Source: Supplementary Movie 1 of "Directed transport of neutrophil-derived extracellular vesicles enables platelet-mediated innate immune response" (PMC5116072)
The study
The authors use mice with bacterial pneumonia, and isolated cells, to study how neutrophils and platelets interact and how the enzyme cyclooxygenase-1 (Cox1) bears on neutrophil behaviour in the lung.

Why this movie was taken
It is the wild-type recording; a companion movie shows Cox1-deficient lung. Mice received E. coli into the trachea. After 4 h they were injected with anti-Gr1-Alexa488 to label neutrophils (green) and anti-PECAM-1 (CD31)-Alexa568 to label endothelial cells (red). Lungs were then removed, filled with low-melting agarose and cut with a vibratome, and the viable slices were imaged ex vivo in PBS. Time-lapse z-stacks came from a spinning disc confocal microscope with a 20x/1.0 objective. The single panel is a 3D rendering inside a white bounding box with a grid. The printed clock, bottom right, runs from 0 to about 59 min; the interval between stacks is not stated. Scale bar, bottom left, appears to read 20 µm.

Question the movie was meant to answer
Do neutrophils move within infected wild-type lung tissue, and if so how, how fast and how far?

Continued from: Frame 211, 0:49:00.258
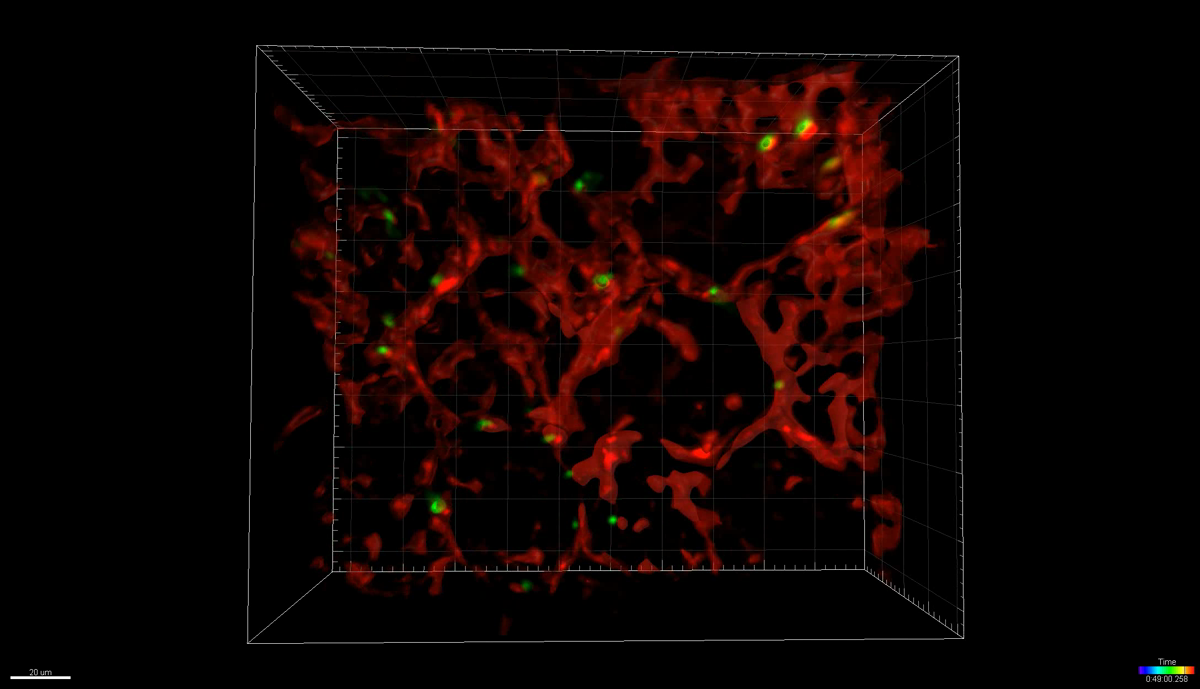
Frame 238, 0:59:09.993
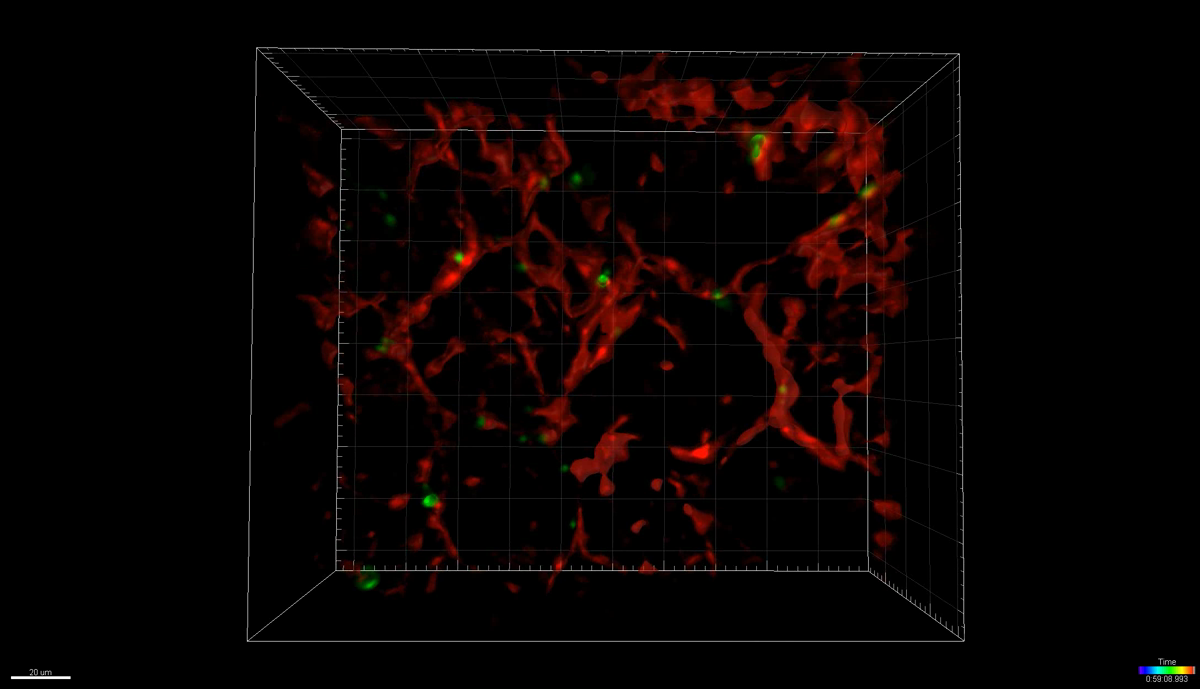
Neutrophils are still alternating between crawling and arrest at the end of the hour. On the vessel beside the upper capillary bed, a single elongated signal resolves into two. One stays while the other slides along PECAM-1-positive endothelium: they are about 6 µm apart by 52 minutes, and the gap then widens steadily, at about 1 µm/min, to some 14 µm. The leaver may be the neutrophil that closed on this spot around 33 minutes, or one hidden there from earlier. The upper cell on the left vessel advances another 10 µm or so, while its partner holds.

In the upper capillary bed, one rimmed neutrophil moves about 5 µm, then curves some 9 µm back past its neighbour's side and fades, perhaps moving deeper; the neighbour elongates in place. The lower-edge crawler moves farther outward before its signal is lost, so its fate is unknown, and another cell appears near the lower corner.

The septum and junction cells barely move, so drift cannot explain these runs. Wild-type neutrophils are therefore motile here, mostly in short runs along walls, but no emigration is demonstrated. PECAM-1 thins again around persistent vessels, probably through signal loss.

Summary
Four hours into E. coli infection, Gr1-positive cells, mostly neutrophils, sit on or within alveolar walls built around a PECAM-1-positive capillary mesh. The opening full turn at time zero shows this arrangement through depth, but not whether each cell is inside a capillary, in the interstitium or on the airspace side. By 11 min, the septum neutrophil had extended over the airspace and retracted with little net travel. By 22 min, a neutrophil on the central vessel had stretched, retracted its rear and moved nearly 20 µm, with a second run by 34 min. The septum cell then travelled about 13 µm (34–45 min) and slowed. From 45 to 59 min, one left-vessel neutrophil made successive runs while its partner held. The junction cell stayed almost fixed throughout. Without circulation, such unequal movement points to active, probably actin-driven crawling punctuated by arrest. Signal fades during the hour, but the main vessels persist and the full capillary mesh reappears in place for about a minute near 49 min. PECAM-1 fades in the companion recording too, so this is not evidence of endothelial breakdown.

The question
The movie answers this partly. It clearly shows that some neutrophils move in infected wild-type lung: compare face-on frames from 11, 22, 34, 45, 49 and 59 min. They probe, extend and retract, and make short runs, mostly along walls. Individual runs cover about 7–20 µm. Speeds are roughly 1–4 µm/min over several minutes and about 5 µm/min for the lower-edge cell at 45–47 min. The fastest step, about 9 µm in one refresh of about a minute, is by the left-vessel cell near 49 min. That cell ends about 28 µm from its position at 34 min, and the lower-edge cell covers over 20 µm in about 8 min before it is lost, whereas the junction cell moves only a few micrometres at most. One image a minute, perspective, depth blur, fading and cells leaving view limit speeds and totals. The zero-time rotation shows no migration, and no emigration is demonstrated. One movie cannot show a Cox1 effect.

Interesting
1. Individual neutrophils switch between arrest and travel, and can reverse. The septum cell probes, runs and slows, ending only about 8 µm from its start in projection; the upper-wall leader slips about 5 µm back toward its partner, then moves out again. This could be local searching or confinement by the septum. I am fairly sure of the switching, less of the cause. Faster 3D tracking with chemokine-receptor or integrin blockade would test it.

2. Paired neutrophils behave unequally: at the upper wall, on the left vessel and on the vessel beside the upper bed, one leaves while the other stays. At the last site a cell had closed on the vessel cell around 33 min, so pairs may form and part within the hour. Partners might differ in activation, adhesion, compartment or platelet binding. Confidence is moderate, since contact may be projection. Luminal, epithelial and platelet labels with integrin activation staining could separate these.

3. Two travellers, on the central vessel and on the septum, carry a brighter Gr1 patch behind a dim extension. Antibody-bound Gr1 may gather at the rear. The antibody itself might alter motility: antibody binding to Ly6G, one of the proteins Gr1 antibody recognises, is reported to attenuate beta-2-integrin-dependent neutrophil migration (PMC8302578). Confidence is low, because depth could dim the front and the septum cell lies at the edge of the imaged volume. A membrane dye, a genetic neutrophil reporter without anti-Gr1, and Fab labelling would test both ideas.

